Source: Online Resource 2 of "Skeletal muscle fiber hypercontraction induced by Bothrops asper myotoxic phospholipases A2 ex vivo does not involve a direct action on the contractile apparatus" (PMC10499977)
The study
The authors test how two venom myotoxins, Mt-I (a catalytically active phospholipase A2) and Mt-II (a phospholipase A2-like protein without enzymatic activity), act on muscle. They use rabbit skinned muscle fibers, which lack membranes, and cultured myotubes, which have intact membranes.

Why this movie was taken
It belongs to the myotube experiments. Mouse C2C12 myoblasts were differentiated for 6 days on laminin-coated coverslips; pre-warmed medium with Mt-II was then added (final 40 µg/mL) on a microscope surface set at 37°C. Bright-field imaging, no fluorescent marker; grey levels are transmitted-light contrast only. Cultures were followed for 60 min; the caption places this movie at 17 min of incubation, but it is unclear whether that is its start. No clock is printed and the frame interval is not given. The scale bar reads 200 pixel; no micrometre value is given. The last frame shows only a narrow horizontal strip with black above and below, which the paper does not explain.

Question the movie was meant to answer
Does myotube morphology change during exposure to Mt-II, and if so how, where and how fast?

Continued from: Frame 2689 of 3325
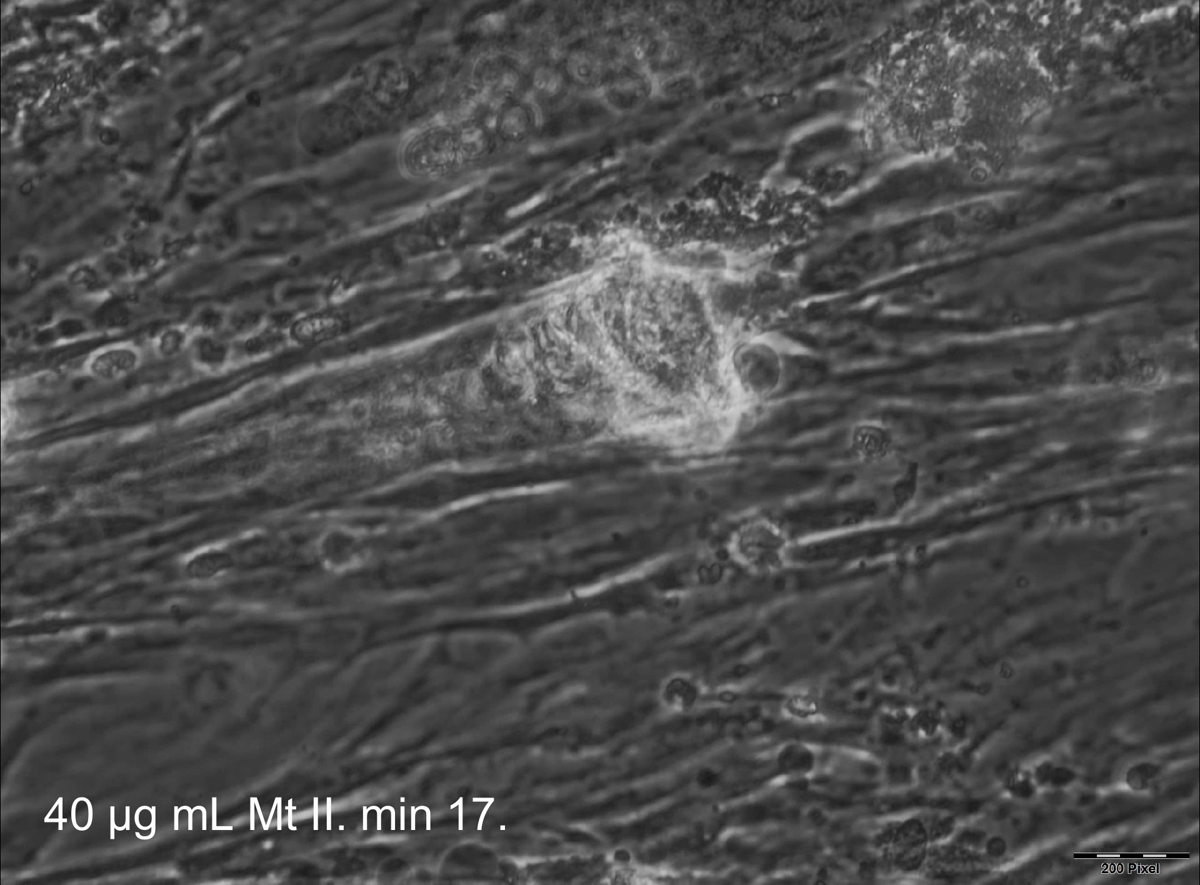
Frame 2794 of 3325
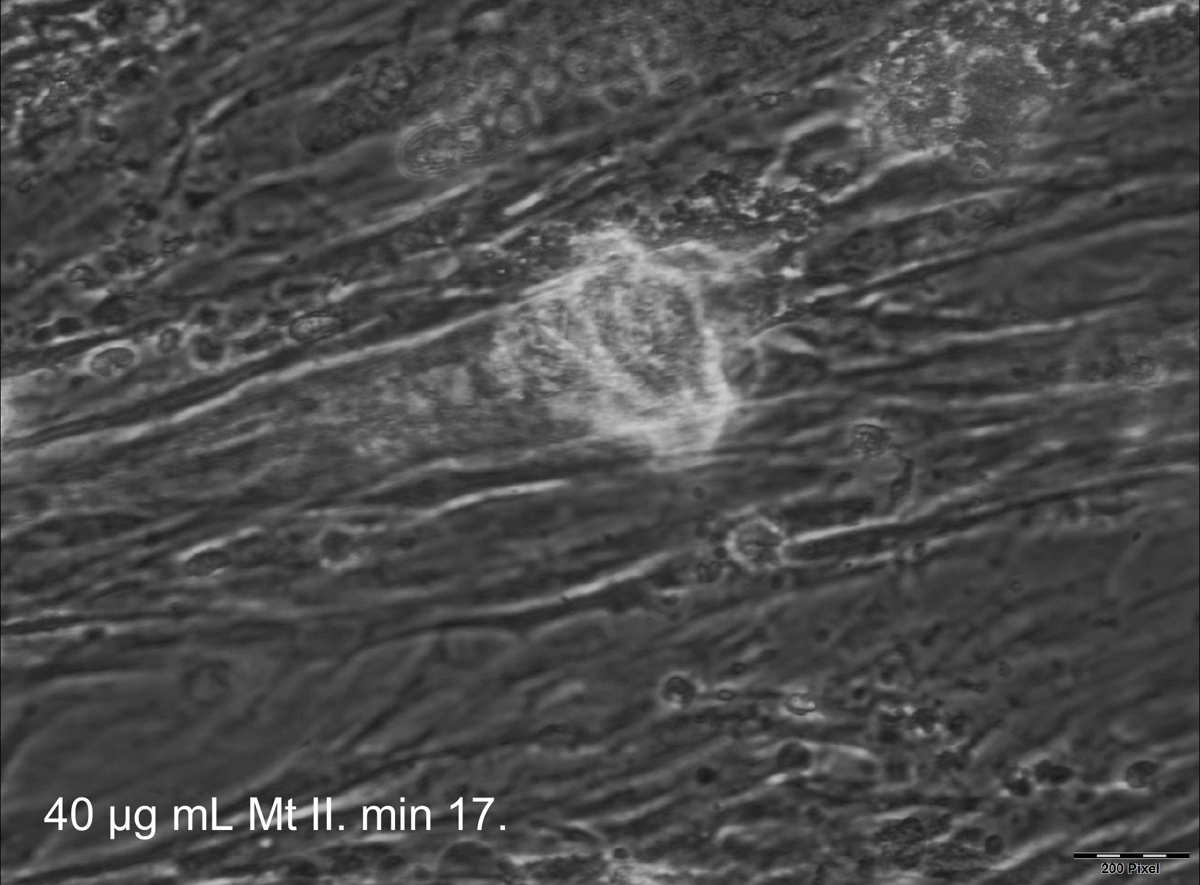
The contracted myotube stays still at first, then starts to slide backward along its own lane. For most of the interval the clump, its front swelling and the folds behind it keep their shape, which fits a sustained contracture, and the swelling no longer measurably inflates. Toward the end, the clump's front, middle and rear folds all begin to move back together, by roughly a tenth of a scale bar, while the flat cells ahead and beside it do not move at all.

Because the whole clump moves as one piece, this is neither re-extension nor further compaction; probably the attachments at its front are starting to yield, so tension in the trailing material now wins. Renewed contraction in that tail could also pull it.

The round swelling is carried back with the clump's edge and stays about as large, which supports its being attached to the clump, as a bleb would be, rather than a separate cell lying ahead. The softer look in the last frames is smearing as the view begins to move, so it says nothing about rupture.

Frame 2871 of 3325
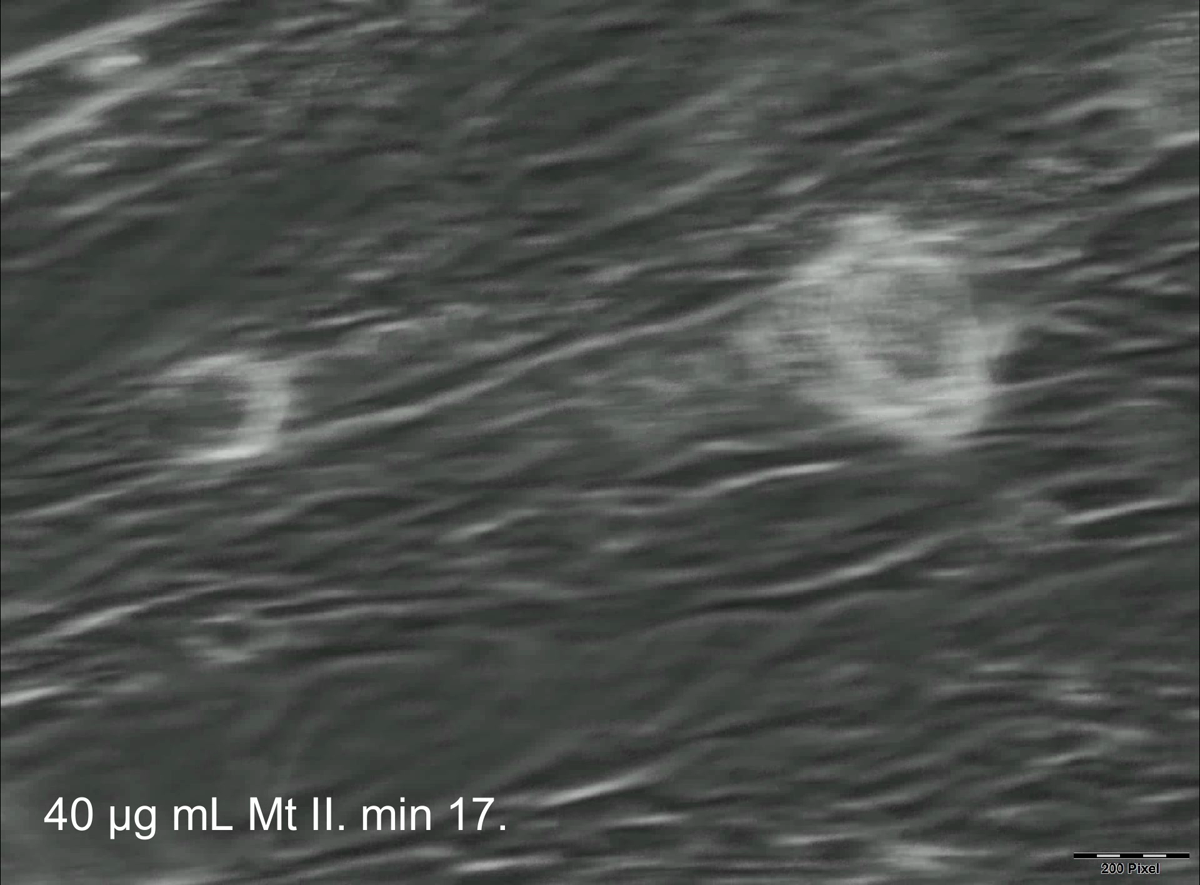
The contracted myotube keeps slipping backward along its lane, holding its coarse, folded form without re-extending. Its front and rear folds retreat together by roughly a quarter of a scale bar while the flat neighbours stay fixed, so the clump is moving as a unit, as expected if its forward attachments are yielding under tension from the tail.

At the front, the round swelling changes shape as the clump pulls away: it flattens into a small, clear profile wedged between the clump and a bright-edged dome, and the dome's near boundary is drawn some way after the clump. Probably the swelling and the dome's edge are linked to the clump and being stretched, so this may be the last forward connection. A bleb emptying would also flatten, but no rupture is seen.

The view then slides back along the tube's lane, with motion smearing fine detail. The rounded, crescent-edged cell that reappears behind the clump is the bright-rimmed cell passed earlier, with the same ring-shaped cell beside it. It keeps its distance from the paired cells, so it is a bystander beside the lane and not a newly contracted mass.

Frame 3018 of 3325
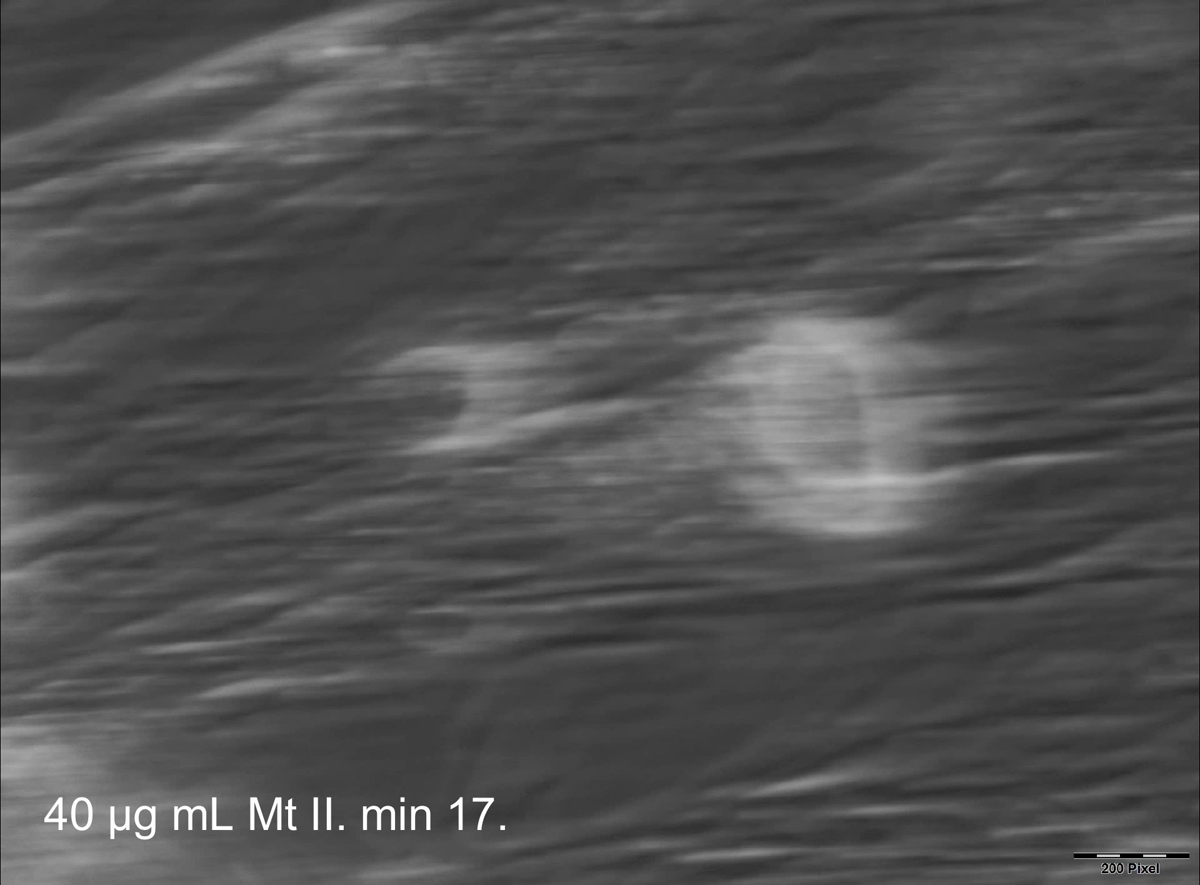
The contracted myotube is losing its forward anchorage and recoiling back along its own tail. The clump first creeps about 0.4 of a scale bar toward the bright-rimmed cell, stretching the material at its front, then slips abruptly and much faster, by roughly two scale bars, already slowing by the end. The bright-rimmed cell and paired cells keep their spacing as the view moves, so the displacement is real, although motion blur makes the final distance approximate.

Probably the last laminin or cell contacts ahead gave way at once, letting tension in the trailing tube pull the clump backward; a slow yield followed by a jump and a decaying slide is how a stretched, viscous material recoils when its tether breaks. At the jump the clump blurs while its flat neighbours are still sharp, consistent with rapid movement or lifting off the substrate. The slide continues while the view is still, so fluid drag from moving the stage cannot be the whole cause, though it might have triggered the break; contraction behind could add to the pull. Where the dome and front profile stood, no obvious bleb remains, but I cannot tell rupture from removal with the clump.

Its earlier rest therefore reflected a precarious force balance, not just finished shortening.

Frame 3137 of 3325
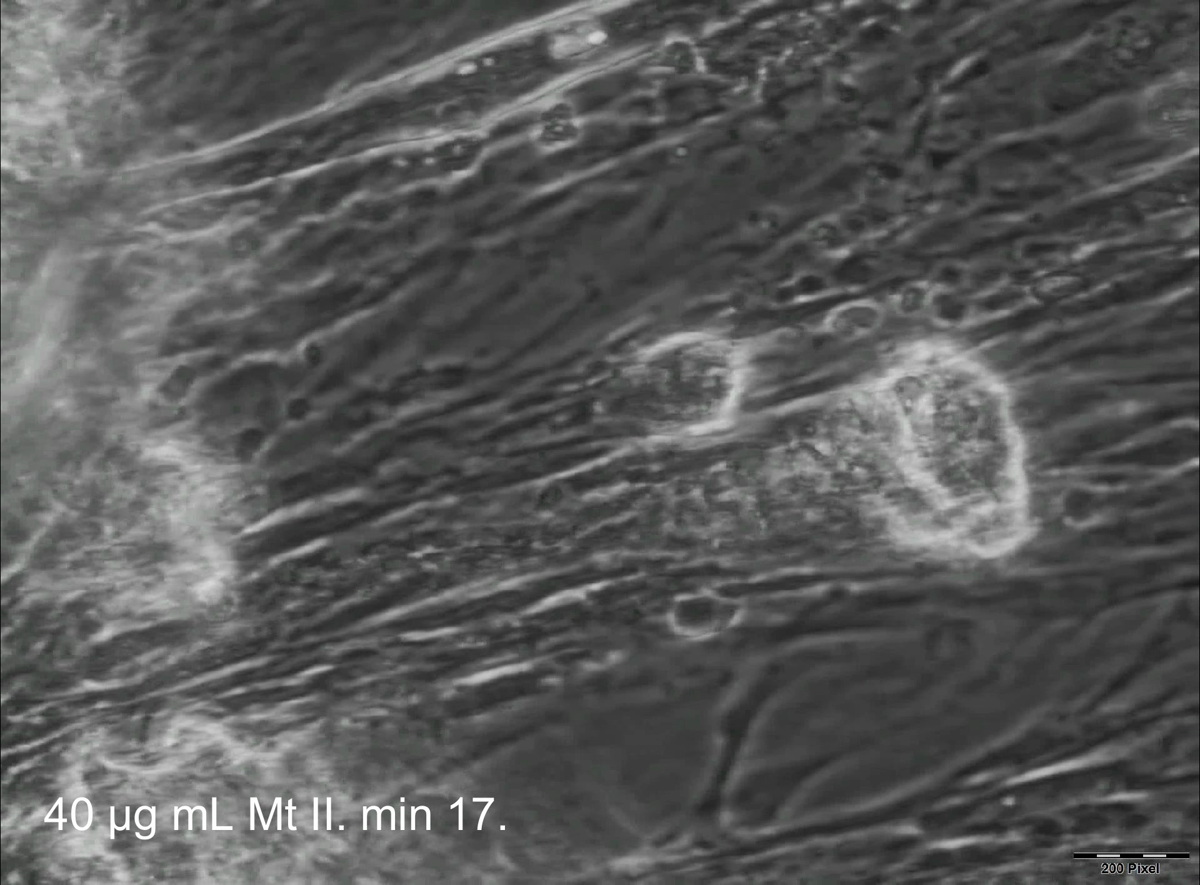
The contracted myotube keeps being drawn back along its own tail, but ever more slowly, as expected when the tension that pulled it free is running down. Measured against the stationary paired cells and bright-rimmed cell, its leading rim retreats nearly one scale bar, and each successive stretch of time brings only about a half to two-thirds or so of the previous movement until the pace levels off. Such a fading approach fits viscoelastic recoil of the stretched tail better than a constant contractile pull, although calcium-driven contraction cannot be excluded. Much of it happens while the view is still.

A small round profile stays put as the clump's edge leaves it, perhaps an underlying cell or membrane left behind. At the far end of the same lane, next to the hazy granular clump, another smooth round profile slides about a third of a scale bar toward that clump and becomes less distinct. It moves in the same direction as the recoil, so the tube is probably being gathered along its whole length toward an anchorage there; it could be a nucleus, vacuole or bleb carried with the contents, or a loose cell.

The contracted clump keeps its rim and folds without visible rupture. The hazy masses behind it are the two dense clumps joined by a strand-like waist that were seen earlier, coming back into view rather than newly formed.

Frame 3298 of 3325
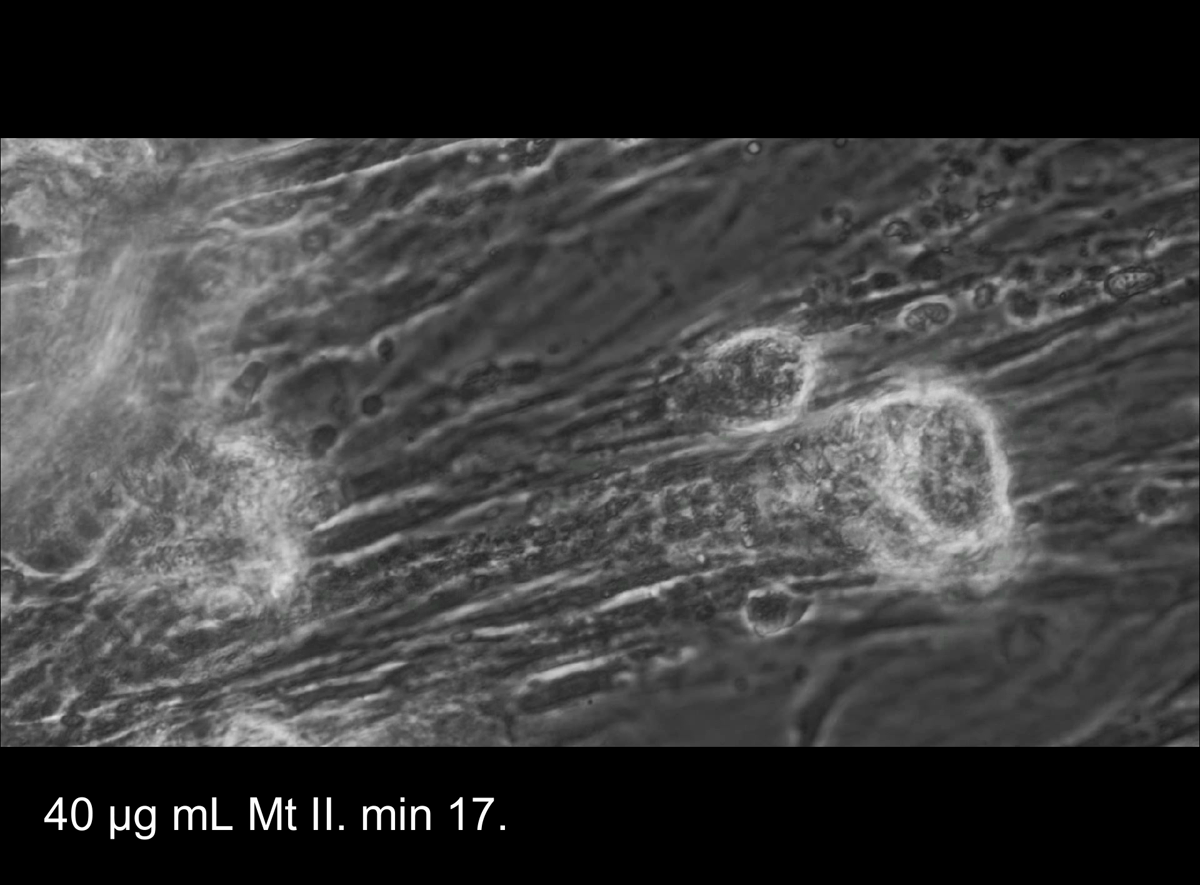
The contracted myotube is still being reeled in along its own tail. Measured against the stationary paired cells, its leading rim withdraws about another 0.7 of a scale bar, widening the gap to the small round profile left ahead of it. The pull does not simply die away: the creep first slows almost to nothing, then the rim steps back abruptly by about 0.15 of a scale bar as sharpness also changes, and afterwards creeps steadily at roughly twice the pace before the step. The step could be another attachment letting go, or a gap in the recording; but the steady pace that follows is not what fading elastic recoil alone would give, so continuing contraction in the tail probably contributes. I therefore concluded too soon that the pull was running down.

The bright-rimmed cell keeps its place, as do the two hazy clumps behind, which sit where they did when first seen, so they probably already sit at a force balance, while this tube lacks front anchorage to resist the pull. The tail between becomes coarser and more granular, which suggests compaction as well as sliding.

No burst or re-extension is visible, although the final crop hides some cells. Overall, the myotubes shorten locally and at staggered times while many neighbours stay extended; without a toxin-free control, Mt-II is the probable rather than proven cause.

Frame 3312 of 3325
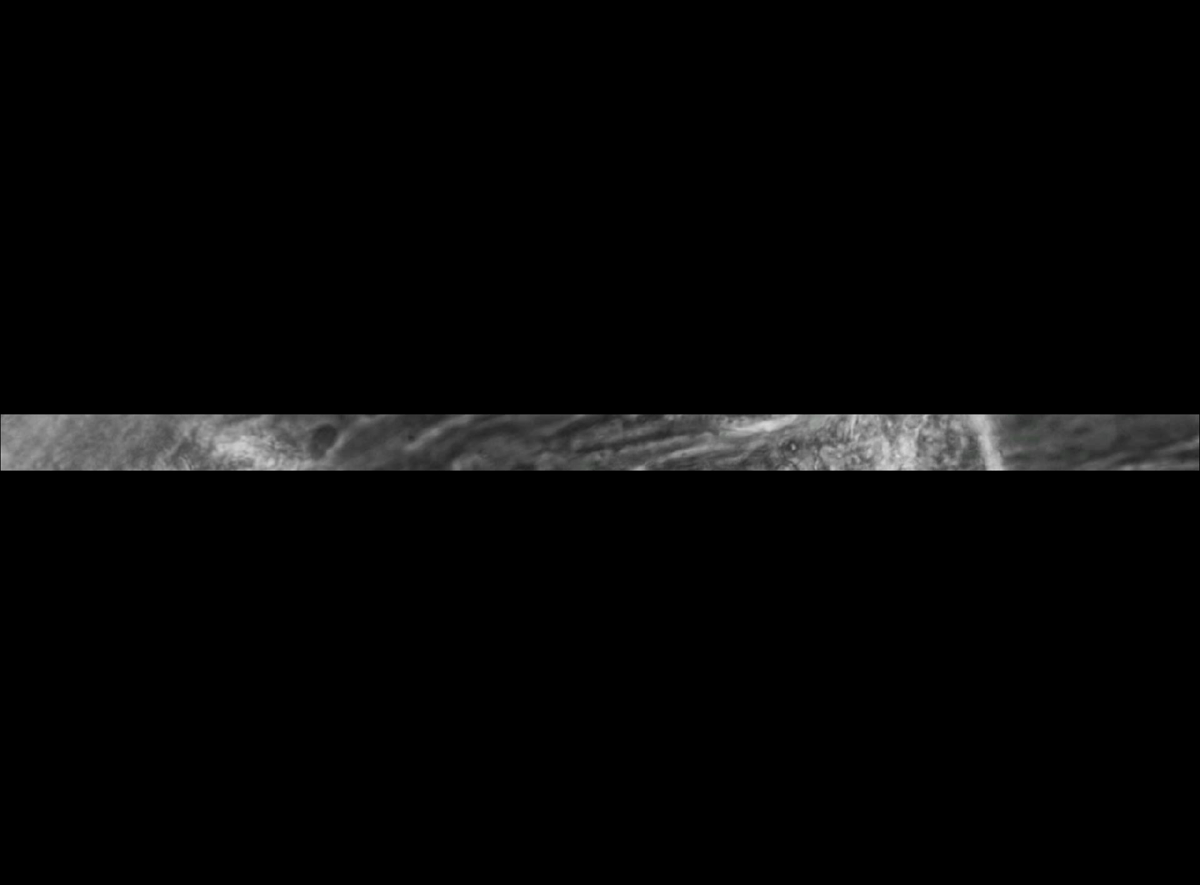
The contracted myotube stays short and dense to the end of what can be seen, without re-extending. While the picture closes to a narrow strip, which is a closing video transition and not a cell event, its bright leading rim holds almost the same distance from the dark round cell beside the hazy mass. Any further retreat is too small to separate from noise. The interval is too brief to show that the pull has ended.

Persistent shortening still fits calcium-driven contracture after Mt-II permeabilisation, but a detached tube held by elastic tension would look the same. The strip hides the crescent-edged neighbour and most extended cells, so their final state and any late blebbing or rupture cannot be judged. Without a known frame interval, the movie gives the order and relative pace of the retractions, not their true speed.

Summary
C2C12 myotubes are multinucleate contractile cells held extended by adhesions to laminin. From other work, Lys49 myotoxins such as Mt-II disturb muscle membranes without phospholipase activity; in cell cultures calcium is first released from internal stores and then enters massively (PMC6045611), and calcium influx can drive hypercontraction (PMC11096208). Calcium was not measured here.

The movie is labelled minute 17, but its frame interval is unknown, so times are frame numbers. A large granular myotube or bundle was already creeping from the first frames. It shortened and compacted with growing speed against a still-anchored end (1–1016), then slid as a clump, probably losing its grip (1016–1436), and nearly stopped by 1709, although its tail was still being reeled in. The view moved on, and another myotube's granules slid along its axis and condensed into crossbands (1709–1842). A thickened front then travelled along a broad segment for about three scale bars, gathering it into a folded clump (1842–2262), which slowed and almost stalled by 2661. From about 2773 this clump slid backward, slipped abruptly near 2980, recoiled ever more slowly, and was still creeping at 3298. It never re-extended, and many thin neighbours stayed extended. Smooth swellings, possibly blebs, appeared, but no rupture was seen.

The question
The movie answers this partly. Myotube morphology clearly changes during exposure: thick, granular myotubes shorten, compact and partly detach (1–1436 and 1709–2262), while neighbouring cells hold still, which rules out stage drift. The change is regional and staggered, and in one myotube it spreads along the axis. Later backward slipping (2773–3298) suggests failing anchorage. Blebbing is only suggested (1436, 2661); the later swelling moved with the clump, which supports its being attached to it.

The pace is uneven, with steady advance, acceleration, stalls and one fast slip, but true speed cannot be given without a frame interval or micrometre scale. The paper's companion movie, labelled minute 1 with the same dose, shows a broad myotube lying extended and still, as expected if the response takes time to develop; it is a different field and also contains toxin. There is no pre-toxin view or toxin-free control, so Mt-II is the probable rather than proven cause, and onset lies at some unknown time before this movie's first frame.

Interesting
1. Shortening travels along the myotube as a front at a nearly steady pace (1842–2262). The travel is clear; its mechanism is not. Calcium could spread stepwise, or pull could peel successive adhesions. Calcium imaging with adhesion labelling, with and without external calcium or a myosin inhibitor such as blebbistatin, would separate these.

2. Thick, granular myotubes collapse while adjacent thin cells stay extended (596–1436, 2262). I am confident of the contrast, but not of its cause: maturity, toxin binding or contractile content could differ, and some thin cells may be unfused myoblasts, which other work regards as less sensitive than myotubes (PMC6045611). Fluorescent Mt-II followed by myosin heavy chain staining of the same cells would test this.

3. A stalled clump later recoils along its tail: a slow start (2773), an abrupt slip (about 2980), a decaying slide (to about 3170), then a steadier creep (to 3298). The movement is certain, although view movement blurs the slip itself. The decaying phase looks like viscoelastic recoil after the front adhesions failed; the steadier creep suggests contraction behind also pulls, unless the small step near 3180 is a gap in the recording. Laser-cutting the tail, traction force microscopy and vehicle-treated controls would help decide.

